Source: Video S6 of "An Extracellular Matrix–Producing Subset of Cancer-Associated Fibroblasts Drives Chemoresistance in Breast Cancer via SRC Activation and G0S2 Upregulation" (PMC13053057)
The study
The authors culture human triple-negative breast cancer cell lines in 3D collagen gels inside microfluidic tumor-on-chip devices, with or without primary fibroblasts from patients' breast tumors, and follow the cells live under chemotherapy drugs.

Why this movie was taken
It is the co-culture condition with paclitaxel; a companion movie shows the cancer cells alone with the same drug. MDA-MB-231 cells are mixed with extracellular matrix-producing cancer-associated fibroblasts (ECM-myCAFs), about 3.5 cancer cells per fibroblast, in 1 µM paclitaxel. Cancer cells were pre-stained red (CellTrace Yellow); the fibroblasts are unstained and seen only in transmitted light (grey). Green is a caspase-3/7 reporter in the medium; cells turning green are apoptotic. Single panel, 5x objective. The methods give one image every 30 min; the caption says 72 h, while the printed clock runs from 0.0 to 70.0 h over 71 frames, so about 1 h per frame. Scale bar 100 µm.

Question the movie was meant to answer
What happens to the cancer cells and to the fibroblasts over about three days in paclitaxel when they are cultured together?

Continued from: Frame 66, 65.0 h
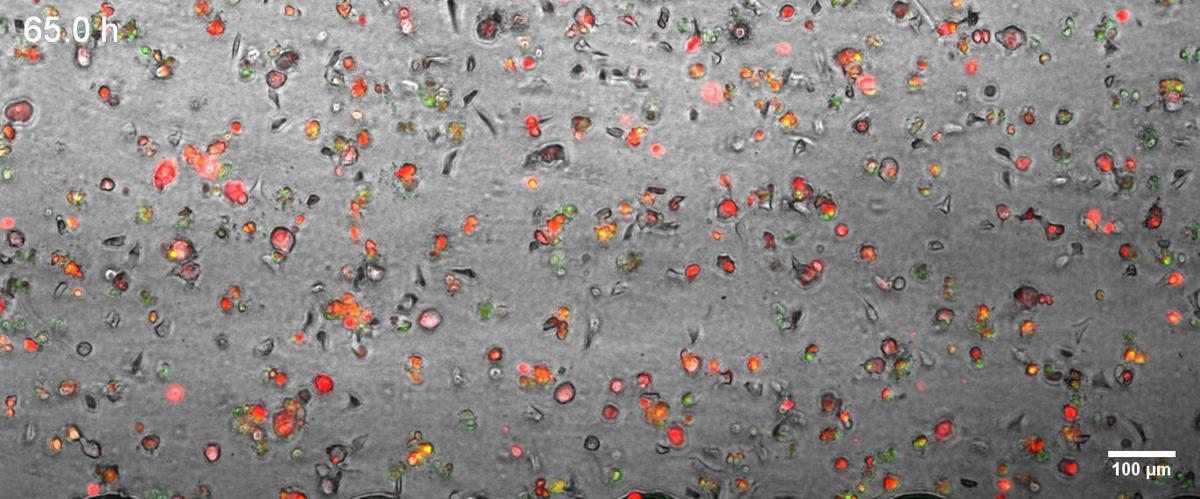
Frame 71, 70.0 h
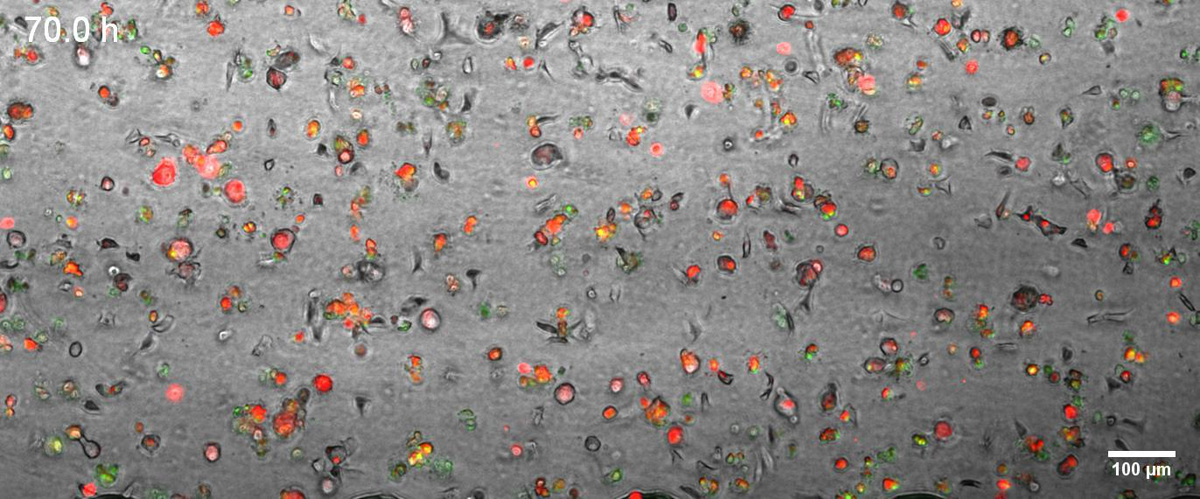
Paclitaxel is still killing cancer cells asynchronously at the end. Above the elongated central cluster, a compact CellTrace-labelled cell breaks into reporter-positive fragments between 65 and 66 h, so collapse and detectable caspase-3/7 activity can coincide. Nearby, the upper cell of the pair that shrank at 50-51 h gains clear reporter only by 69 h, some 18 h later, while its partner stays negative. Between them and the cluster, a very large, weakly labelled cell remains irregular through 67-68 h, then rounds by 69-70 h without reporter. It may be a polyploid survivor entering another mitosis, but detachment or early death is also possible. The cell right of the large cluster that rounded at 63 h also stays smooth and reporter-negative.

Fibroblasts keep lengthening, bending and shortening within hours. One presses against reporter-positive debris by 70 h, showing contact but not uptake.

Over the whole movie, cancer cells undergo widespread, staggered apoptosis, and intact-looking, reporter-negative ones end at roughly a quarter of their starting number. Fibroblasts persist and stay active, mostly without evident reporter, but most remain shorter than at the start. This movie alone cannot say whether they protect cancer cells.

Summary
MDA-MB-231 cells and ECM-myCAFs share a collagen gel under paclitaxel, which stabilises microtubules and usually harms cells that attempt division. Cancer cells begin mostly round and reporter-negative, while many fibroblasts are long spindles. Long fibroblast profiles roughly halve within 2 h, and one cancer cell activates caspase-3/7 by then. Apoptosis stays rare through 20 h, then spreads cell by cell and is common by 47 h. Dying cells bleb, shrink and fragment, and some lose CellTrace. Reporter-positive area levels off from about 50 h, although intact cancer cells go on disappearing. By 70 h fragments are abundant and roughly a quarter of the intact-looking, reporter-negative cancer cells remain, some very large. This staggered timing fits cells meeting a damaged mitosis at different moments, although no spindle or chromosome is visible.

Many fibroblasts resume lengthening, bending and shortening, but recovery is partial: at 70 h most are still shorter than at the start. Few show convincing caspase signal. The cancer cells hardly migrate.

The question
Over 70 h, paclitaxel is accompanied by progressive, asynchronous apoptosis of the cancer cells. Intact cells dominate at 0-20 h, reporter-positive and fragmented cells are widespread at 47 h, and more have broken down by 70 h. Fibroblasts retract early (0 versus 2-5 h), but many persist and keep changing shape to the end, mostly without reporter.

The companion movies support a drug effect on both populations. In untreated co-culture few cancer cells turn reporter-positive, and fibroblasts keep long, branched processes to the end. In the cancer-only paclitaxel movie, death starts at a similar time and intact-looking cells fall at nearly the same pace, to about a fifth. Reporter takes up a somewhat larger share of the labelled material there (about 60% versus 50% at 69 h). One field of each therefore shows no clear fibroblast protection, and at most a modest one. CellTrace also fades in untreated cells, so these fractions are rough. Because fibroblasts are unstained and dead cancer cells can lose CellTrace, some fibroblast deaths could be misassigned. Replicate fields and labelled fibroblasts would settle both points.

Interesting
First, fibroblasts shorten within about 2 h, long before widespread cancer-cell death. Paclitaxel is the likely cause: untreated co-culture fibroblasts do not shorten, and fibroblasts from another patient shorten in paclitaxel without cancer cells. Stabilised microtubules may stop supporting long processes, or the drug may raise contraction through GEF-H1 and RhoA, as in cancer cell lines [PMC13559774], although that paper also cites reduced collagen contraction in another setting. Live tubulin and myosin imaging with a ROCK inhibitor would separate these.

Second, single cancer cells round up and become two-lobed by 12-13 h. One of these collapses at 25 h, and very large, weakly labelled cells are present at 70 h. Paclitaxel may produce several outcomes: division, mitotic slippage or polyploid survival. The shape changes are clear, their meaning uncertain. H2B and cell-cycle reporters, followed by drug washout, would show ploidy and regrowth.

Third, breakdown and caspase signal are not consistently ordered. One pair shrank at 50-51 h but only one of the two lit up, at 69 h, while other cells collapsed and lit up together. Another reporter-negative pair looked knobbly from 13 h, yet sent out a process at 58-62 h and gave way to a smooth round cell at 63 h, so a ragged outline need not mean death. The variation is fairly certain. It could reflect slow reporter activation, substrate access, caspase-independent death or living cells with unstable surfaces. A membrane-integrity dye, annexin V and a caspase inhibitor would distinguish them.

